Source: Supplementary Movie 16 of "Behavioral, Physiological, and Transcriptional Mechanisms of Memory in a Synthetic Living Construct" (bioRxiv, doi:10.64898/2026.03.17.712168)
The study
The authors make basal Xenobots, self-propelled spheroids that form from Xenopus laevis embryonic ectodermal explants (animal caps) with no sculpting, scaffold or genetic editing. They have no nerves or muscles and move by cilia on multiciliated surface cells. The authors test how they respond to chemical stimuli.

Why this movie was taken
To map the fluid flow a Xenobot generates before and after ATP (250 µM final in the study's stimulus protocol). Day-7 Xenobots were filmed at 33 frames per second in medium with fine carmine dye particles, in a glass depression slide. Particle image velocimetry (PIVlab) turned particle movement into velocity maps, described as covering 40 frames. Left panel: before ATP ("- ATP"); right: after ("+ ATP"). Black arrows show local flow direction; colour shows flow speed, from dark blue (near 0) to dark red (7.0 × 10⁻⁵ m/s), one colour bar serving both panels. The authors call regions of very high speed (red) "thrusts". No clock or length scale is printed; playback speed is not stated.

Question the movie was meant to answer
Does ATP alter the speed, direction or spatial arrangement of flow around the Xenobot, and if so how?

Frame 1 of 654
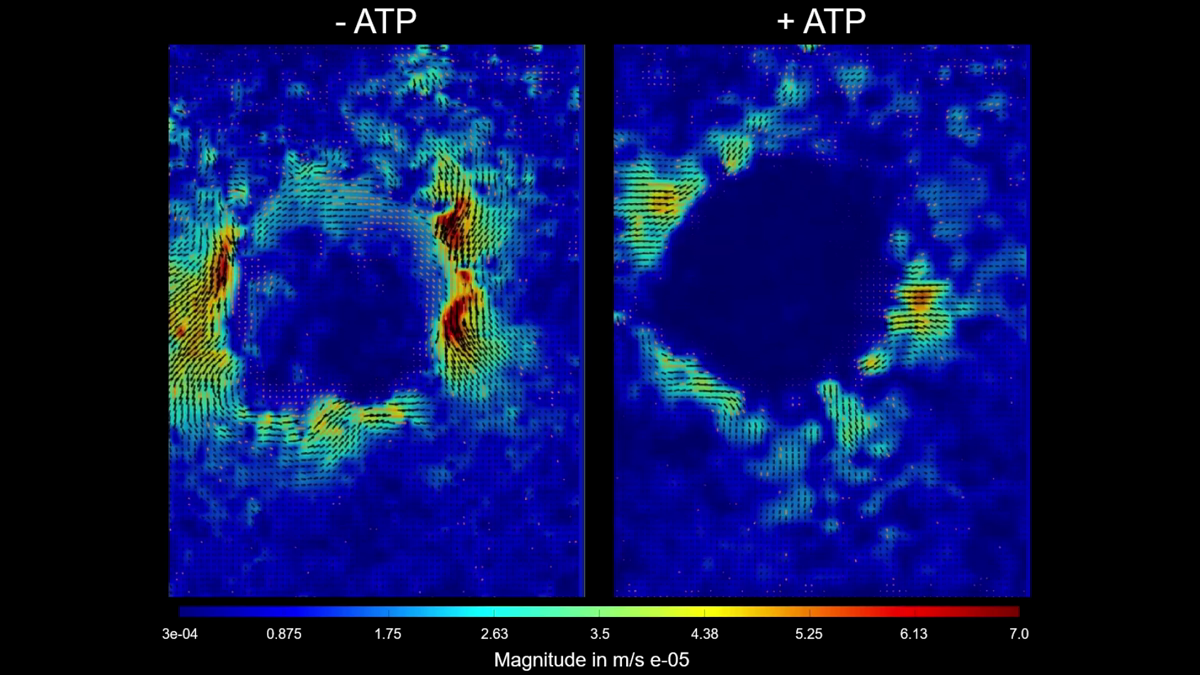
A basal Xenobot is a ball of embryonic ectoderm whose surface includes multiciliated cells. Each of these cells bears many motile cilia, whose asymmetric strokes push water along the surface, and the reaction to that push can propel or turn the whole body. Since there are no nerves or muscles, net thrust and torque depend on where these cells sit, how their beat axes align and how fast they beat. Extracellular ATP is a plausible regulator: in airway epithelium it acts through purinergic receptors and calcium to modulate beat frequency (PMC5951895). The carmine particles report the resulting flow, not the beating itself.

Before ATP, the Xenobot turns clockwise in this view: vectors inside its rim run around the body at about 2 × 10⁻⁵ m/s and fall to zero near its centre. Fast streams above about 6 × 10⁻⁵ m/s hug the two flanks, and both drive water downward.

After ATP, the body interior is motionless. Flow comes in separate, slower patches, peaking near 5 × 10⁻⁵ m/s: an upper-left stream leaves the body, a jet on the opposite side runs toward it, and water leaves the lower side. One moment cannot yet separate an ATP effect from ordinary fluctuation or orientation.

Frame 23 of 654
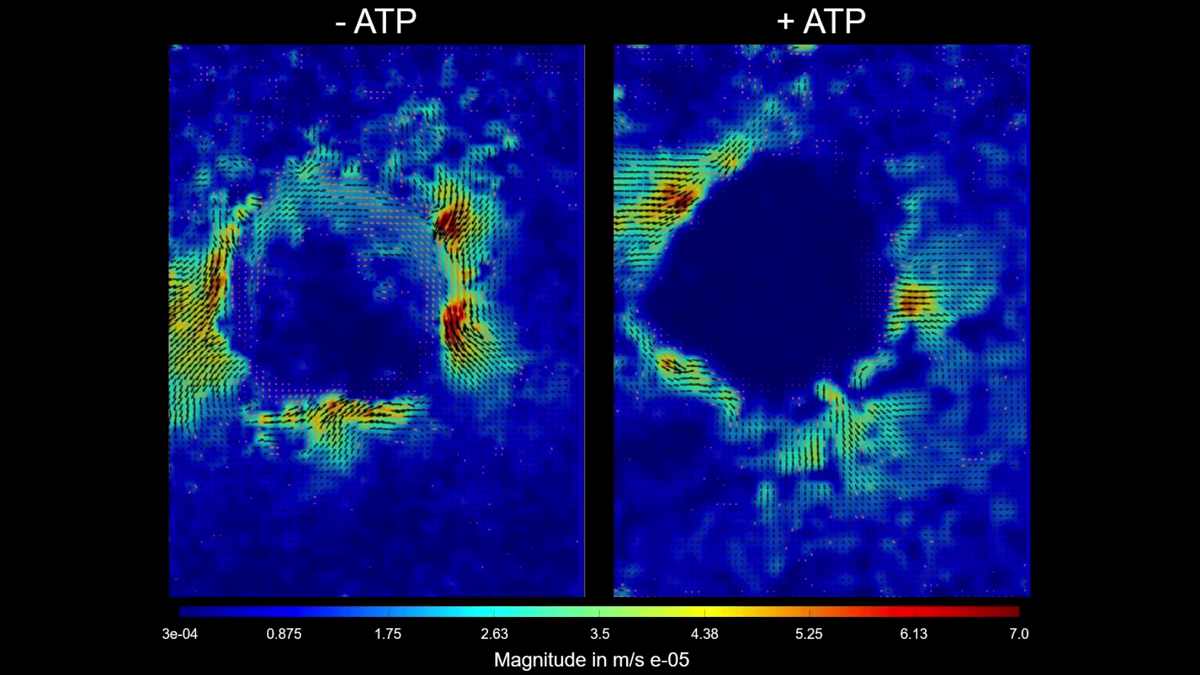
The Xenobot's strongest currents stay at the same parts of its surface in both conditions, as expected if fixed groups of multiciliated cells with set beat axes drive them. The velocity field updates only once in this interval, so this is a comparison of two flow estimates rather than a gradual response. Before ATP the body keeps turning clockwise, but its rim would move less than 1 µm between consecutive camera frames, too little to explain the changes.

Before ATP, both thrusts on one flank persist above 6 × 10⁻⁵ m/s, though smaller, while the opposite flank weakens and flow along the lower edge strengthens into a narrow band.

After ATP, the body interior stays still while the patches partly join: one stream now extends along the upper-left margin, slower water feeds inward from the opposite side, and a fan leaves the lower side. The patchiness noted earlier was therefore partly momentary. Fluctuating ciliary output or uneven particle sampling could explain such changes, and fast water still covers far less area than before ATP.

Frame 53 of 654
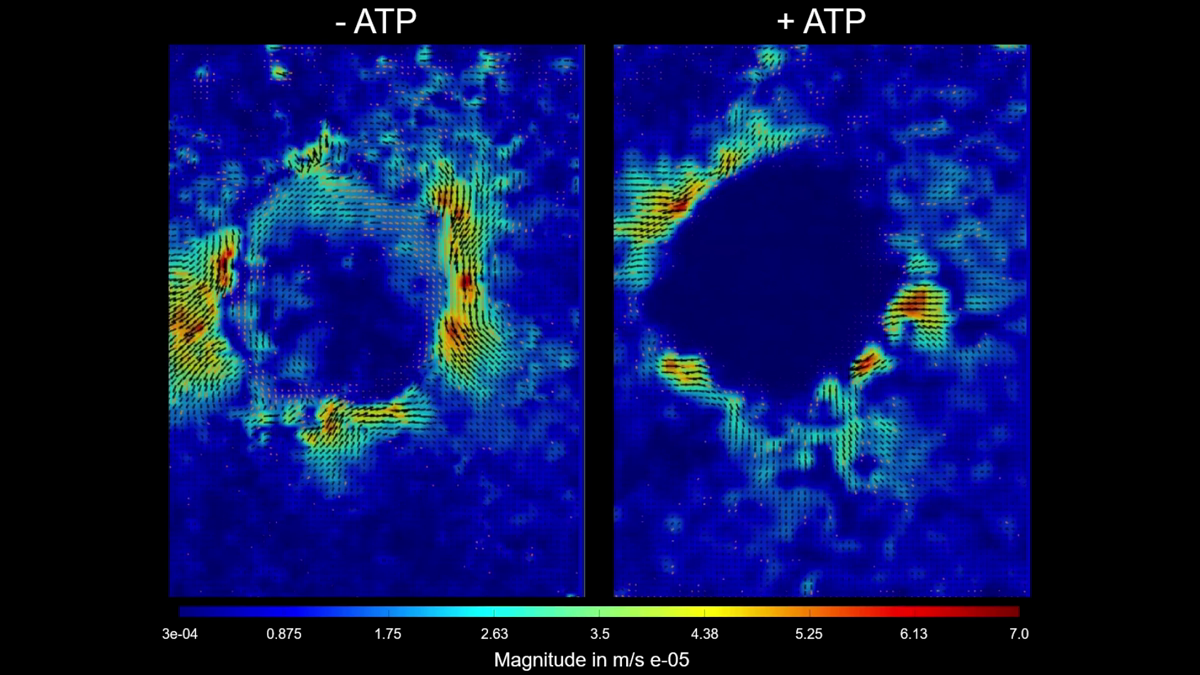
The Xenobot's ciliary pumping keeps its layout while its local strength fluctuates, over two updates of the flow map. At this size and speed viscosity dominates, so water close to the cilia stops within milliseconds of no longer being pushed. A patch that strengthens or fades beside the surface should therefore follow ciliary drive closely, unless particle sampling there changed.

Before ATP, the two thrusts on one flank merge into a continuous stream near 7 × 10⁻⁵ m/s, then weaken to about 6 × 10⁻⁵ m/s while staying joined. Neighbouring ciliated patches probably feed one current along the surface. The opposite flank and lower edge keep pumping, and the body keeps turning.

After ATP, the upper-left stream dips and recovers, the inward jet on the opposite side persists, and a compact fast patch appears beside it where flow had been slower. The upper-right margin stays nearly still, perhaps because few aligned cilia lie there. Peaks now approach 6 × 10⁻⁵ m/s, so single peaks overlap with those before ATP, but the area of fast water remains smaller and the body itself does not turn.

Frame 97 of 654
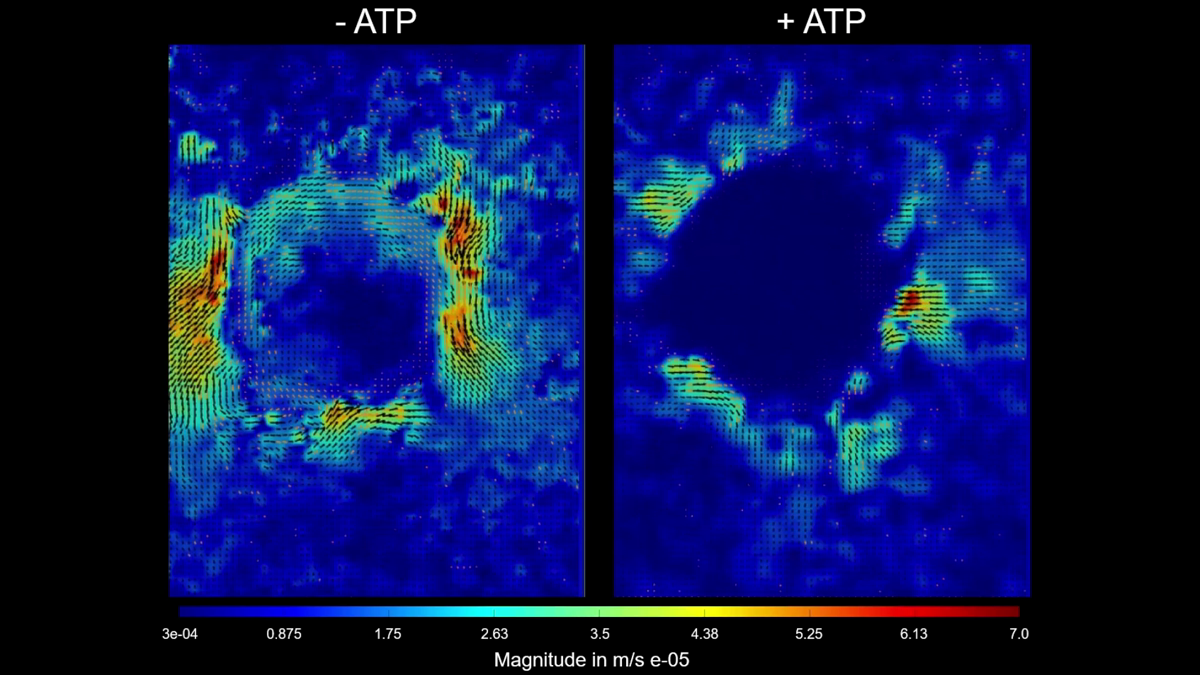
The Xenobot's ciliated regions strengthen and weaken separately, so no signal is visibly driving the whole surface up or down together. The flow map updates three times over this interval.

Before ATP, the right-flank stream first climbs to about 7 × 10⁻⁵ m/s, then eases to about 6, while the left-flank stream lengthens along the margin and carries slower flow past the lower end of the body. The lower-edge current persists. With both flank streams still running along the surface, local beat strength or coordination probably varied while beat axes stayed fixed, though uneven particle sampling remains possible.

After ATP, the upper-left stream holds near 6 × 10⁻⁵ m/s, then abruptly breaks down to a shorter, slower patch; the jet crossing the opposite margin persists above 6. The compact patch beside that jet vanished at the next update, and weak flow now appears at the upper-right margin, so that region is not inert as I suggested. Discrete thrusts are again more evident than continuous streams, but peak speed is still not clearly raised.

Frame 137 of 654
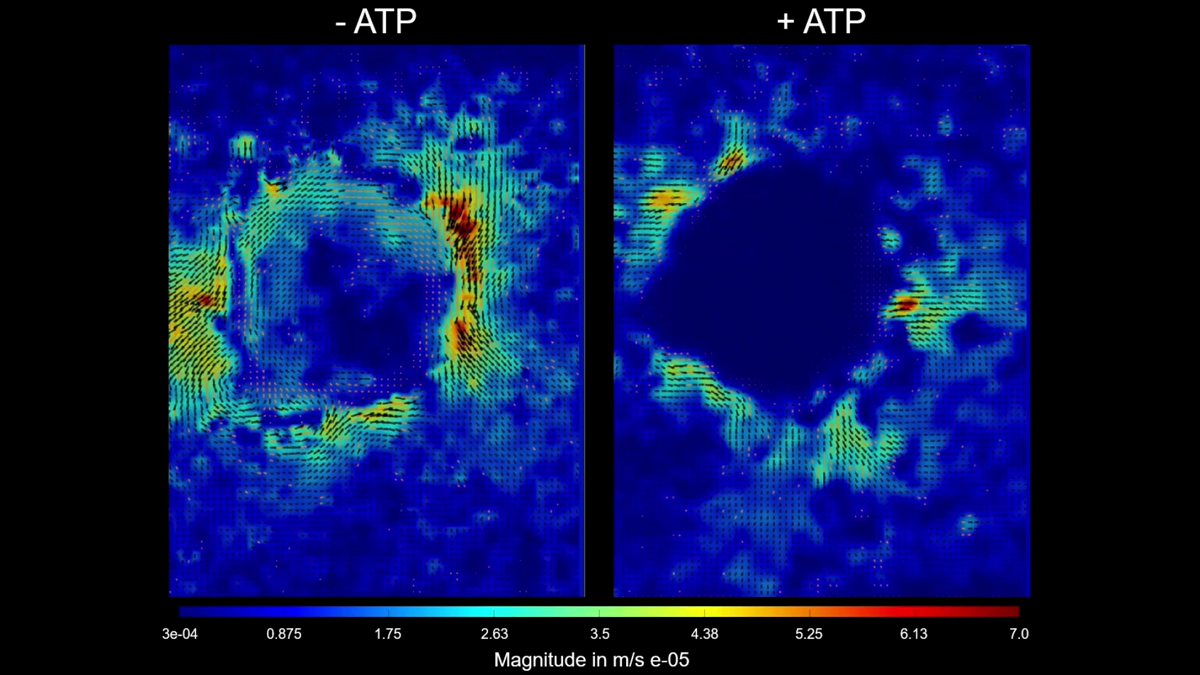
The Xenobot's thrusts now look like the outputs of several neighbouring ciliated groups, whose currents fuse or separate as each one's drive varies. The map updates three times, and the main pumping sites stay put.

Before ATP, the right-flank stream nearly splits into three thrusts, then rejoins into a narrow ribbon peaking near 7 × 10⁻⁵ m/s. The lower-edge current surges above 6 and falls back, while the left flank keeps only a small fast core, so these regions do not rise and fall together.

After ATP, the upper-left collapse I described was brief: a broad stream returns at the next update, then resolves into two fast foci with slower water between them, suggesting at least two groups feed it. The opposite jet persists above 6, and flow from the lower side breaks up, then regroups as a slower fan. Streams split and rejoin in both conditions, so fragmentation alone is not an ATP signature. More consistent is the wider spacing of thrusts after ATP, though uneven particle sampling could contribute.

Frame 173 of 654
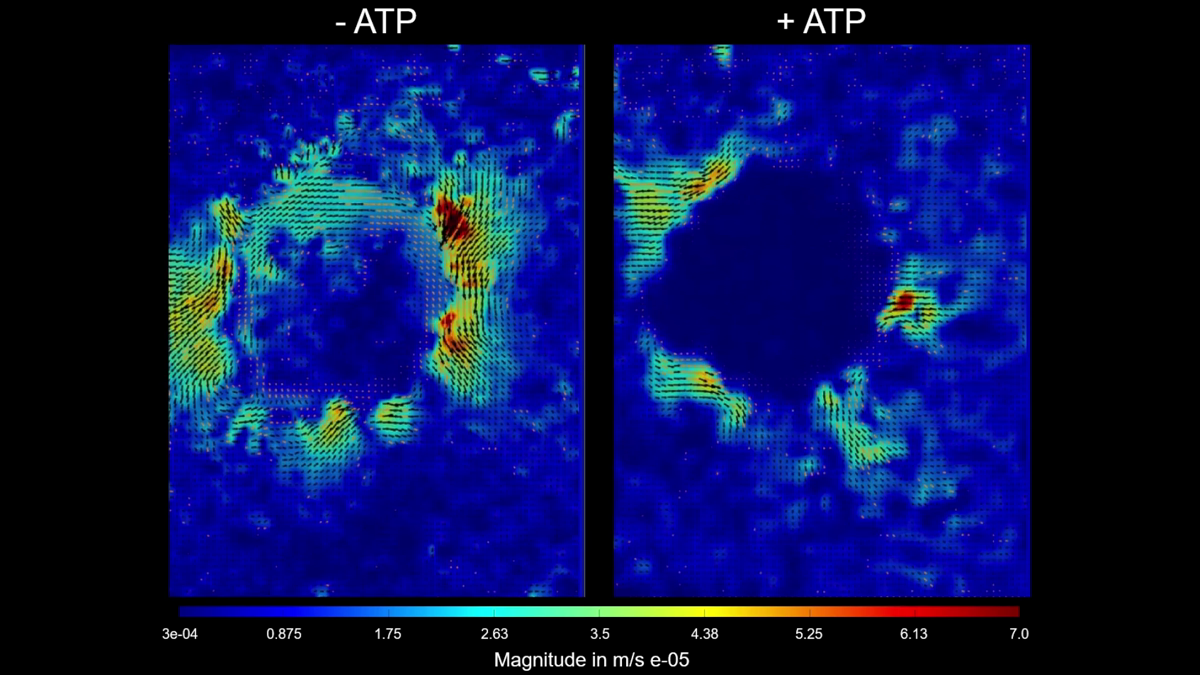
After ATP, the Xenobot's separate pumping regions surge together for one map update, then subside, while the body interior stays still. The upper-left stream lengthens along the margin, the inward jet on the opposite side broadens and the lower side sends out a wide fan; by the current map all three have shrunk, leaving a small jet core above 6 × 10⁻⁵ m/s. This weakens my earlier view that regions vary only independently.

If the roughly 40 maps come from consecutive camera frames, updates are about 30 ms apart, comparable to one ciliary beat in Xenopus epidermis (20–30 Hz; PMC7616087). So brief a surge is hard to explain by a calcium rise and decay. Shared stroke timing is also doubtful, because cilia within one such cell are spread through the beat cycle (PMC7616087); uneven particle sampling or tracking noise is likelier. My earlier "varying drive" may be partly that.

Before ATP, no matching surge appears. The lower-edge band breaks into compact patches that hold their positions, consistent with discrete ciliated groups, while the right-flank stream persists, reaching about 7 at its upper end.

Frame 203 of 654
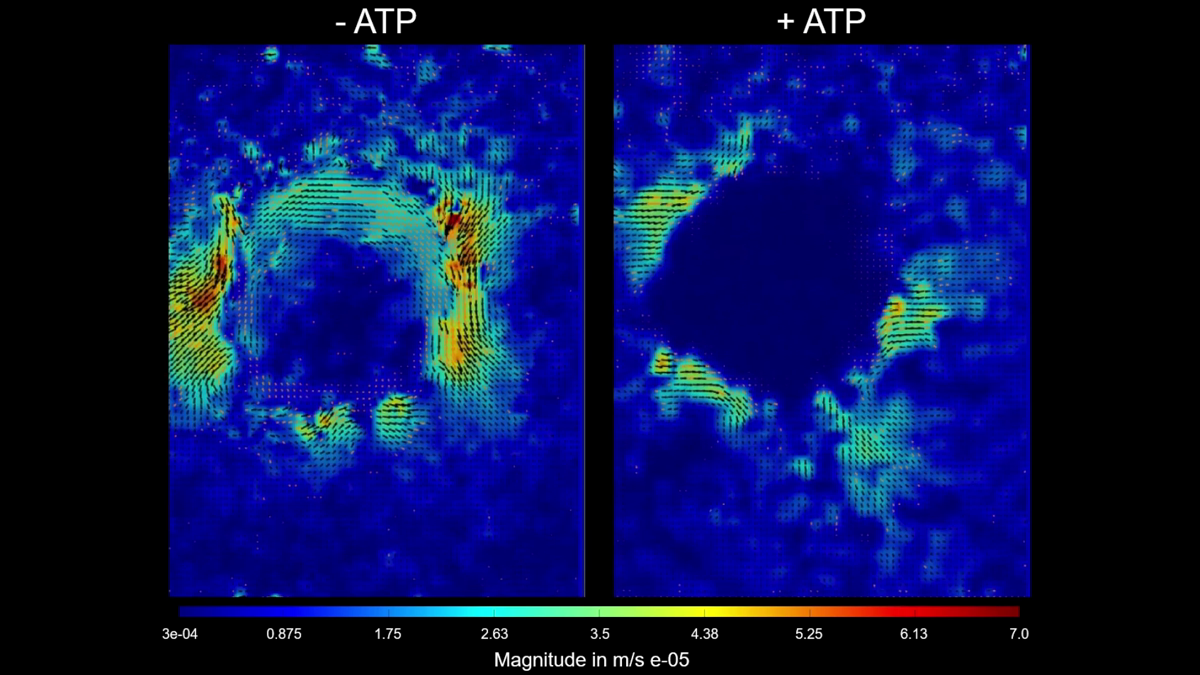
The Xenobot's two flanks strengthen together before ATP and then part ways, so a brief joint surge is not specific to ATP treatment. At the first of two map updates, the right-flank stream gains a chain of foci near 7 × 10⁻⁵ m/s and the left-flank core also speeds up, while the lower-edge patches do not. At the next, the right flank falls mostly to about 5, but the left stays fast. Probably each ciliated group has its own drive or stroke timing, and groups coincide only at times.

After ATP, the upper-left stream again lengthens along the margin, passes 6, and then shrinks to a slower patch. The opposite jet, which I had described as persistently above 6, now drops to about 5 but keeps its site, so its position is steadier than its strength. Flow on the lower side scatters, then regathers into a band and a fan. The wider spacing of pumping sites remains the clearest difference from the pre-ATP state; higher peak speed does not.

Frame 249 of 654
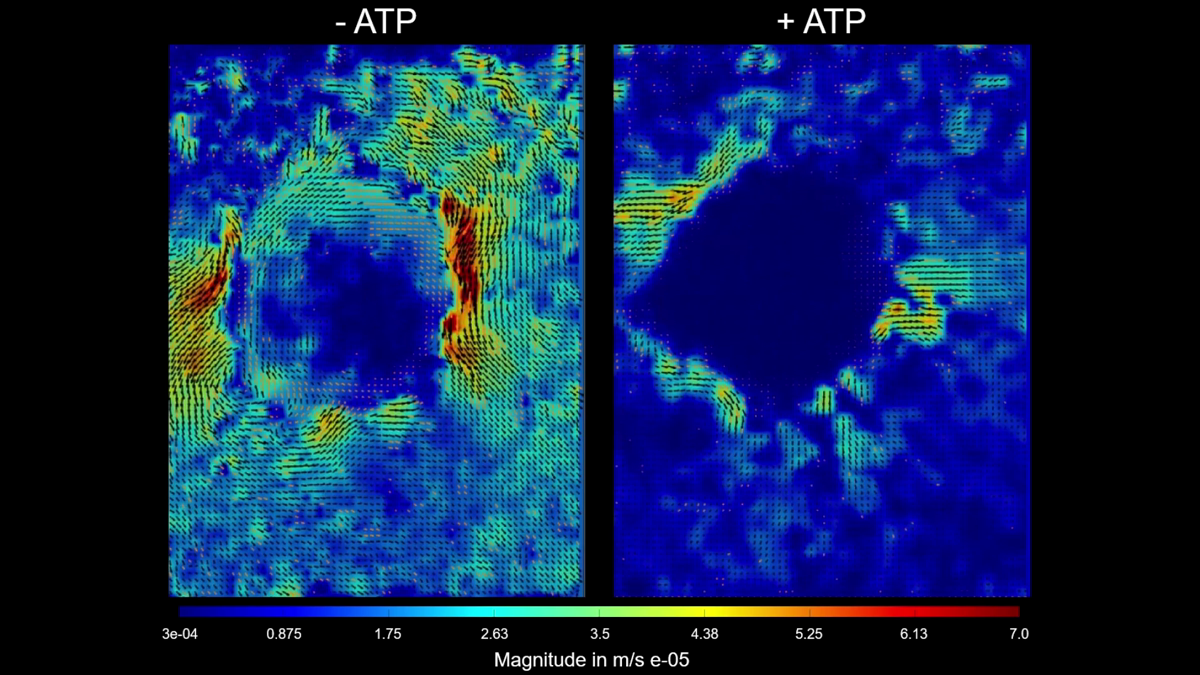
Before ATP, the Xenobot sits in water that begins moving almost everywhere, while the body keeps turning about a still centre. Over the last two of three map updates, formerly still water far from the body reaches about 2 to 3 × 10⁻⁵ m/s, and more in places above it. A shift of the slide or image would also carry the body's centre, which does not move. Flow driven by surface cilia should weaken with distance, yet this rise reaches the field edges. Drift of the surrounding water or false particle matches outside the body are therefore likelier than sudden ciliary recruitment. The right-flank cilia may still have strengthened, because foci near 7 appear there one update before the background rises; the later continuous stream at that speed may be partly drift.

After ATP, distant water stays slow, while the upper-left stream briefly becomes a narrow ribbon above 6, then eases to about 5. The opposite jet splits into small foci, shrinks, then regrows as two lobes directed toward the body, consistent with neighbouring ciliated groups. Even setting the pre-ATP background aside, the fastest water lies beside the flanks before ATP.

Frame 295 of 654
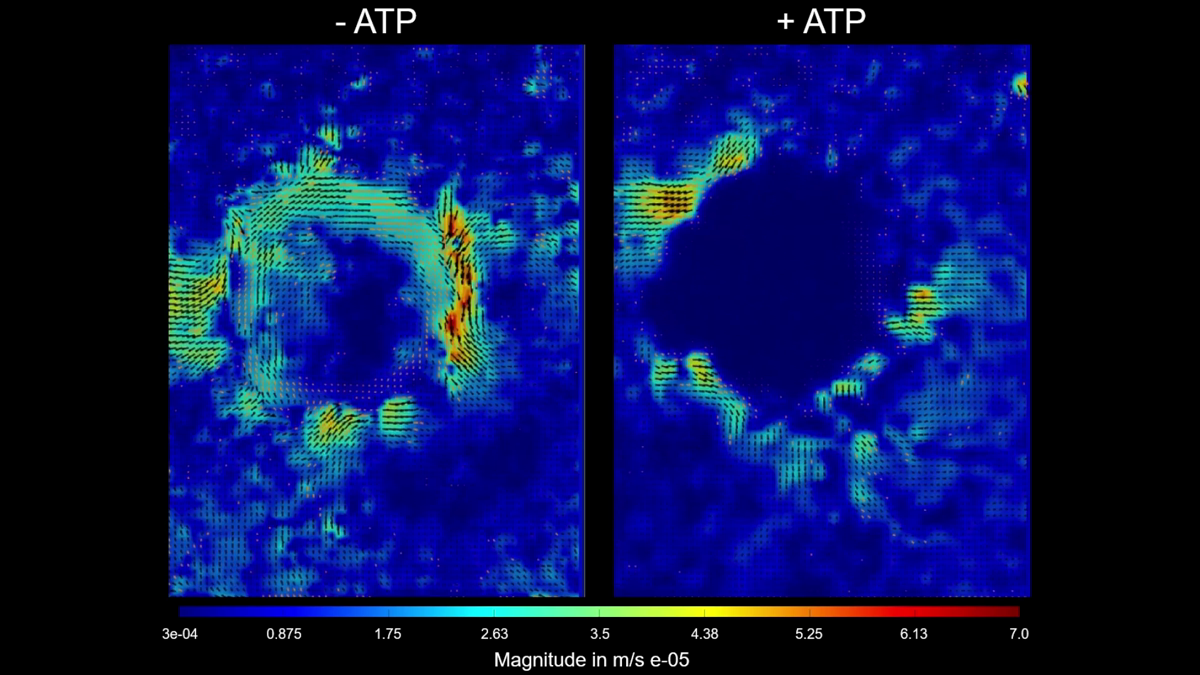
The Xenobot's own pumping stands out again before ATP as the background motion dies away. Over three map updates, distant water falls back toward stillness, mostly within the first two, while fast flow stays beside the body. This supports a brief drift or false particle matching over widespread ciliary recruitment. The left flank loses speed along with the background, from near 7 to about 4 to 5 × 10⁻⁵ m/s, so some of its earlier peak was probably drift. The right flank keeps two foci near 7 after most of the background is gone, then becomes a narrower ribbon near 6, a stronger sign of local ciliary drive. The band along the upper rim is the body itself turning clockwise, and it quickens to nearly 3 as the flanks slow.

After ATP, the body does not turn. The upper-left stream shrinks, regrows and resolves into two foci near 5, as it did earlier. The opposite jet regrows and then narrows, while a compact lower-side thrust lasts only one update. The recurring sites again fit fixed ciliated groups with fluctuating output, with no sustained rise in speed.

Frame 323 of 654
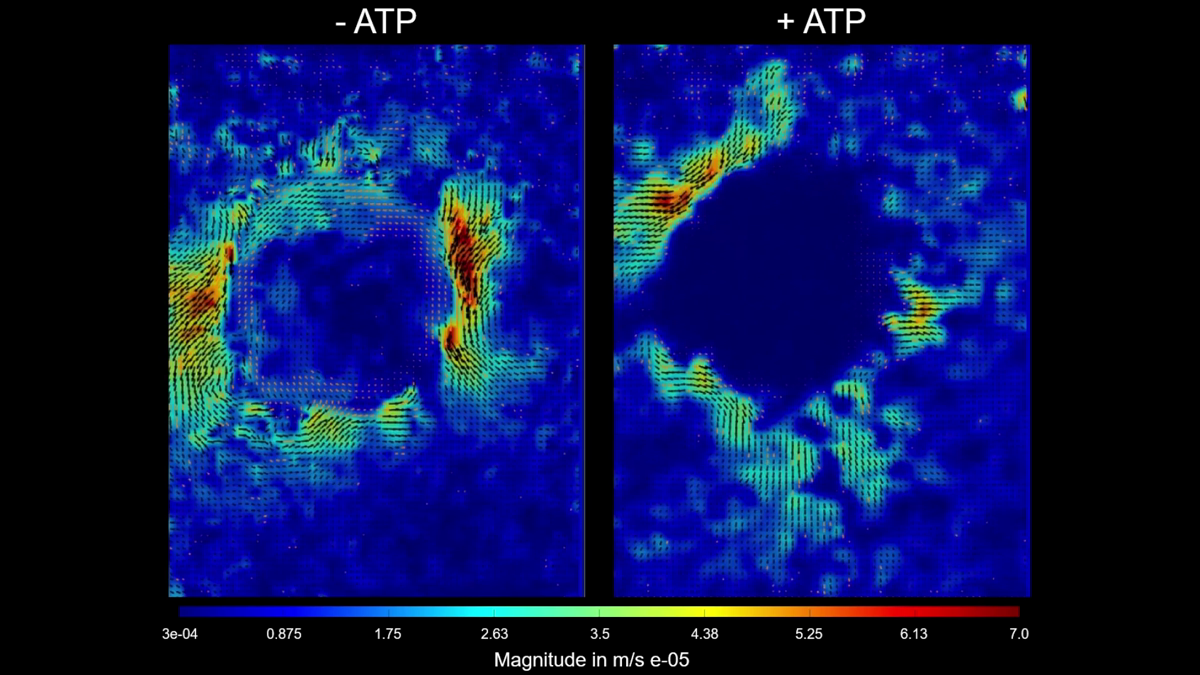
The Xenobot's pumping flanks strengthen together in a single map update before ATP, this time with distant water nearly still. The left flank rises from about 4 to 5 to above 6 × 10⁻⁵ m/s, and the right flank gains a broad core near 7 that spreads into slower flow past its lower end. Without background drift, local ciliary drive is the likelier source. The left flank's earlier peak therefore need not have been mainly drift, as I suggested. The turning rim slows from about 3 to 2 as the flanks speed up. That fits the flanks' geometry: both push water downward on opposite sides, so much of their torque could cancel.

After ATP, the two upper-left foci fuse into a long stream peaking above 6, and the lower side sends out a wide fan, while the inward jet widens at about 5. This repeats the earlier joint surge at the same sites, with the body still. Since both conditions show such surges, their occurrence does not distinguish ATP. The extent of fast water does, because it remains smaller after ATP even in this surge.

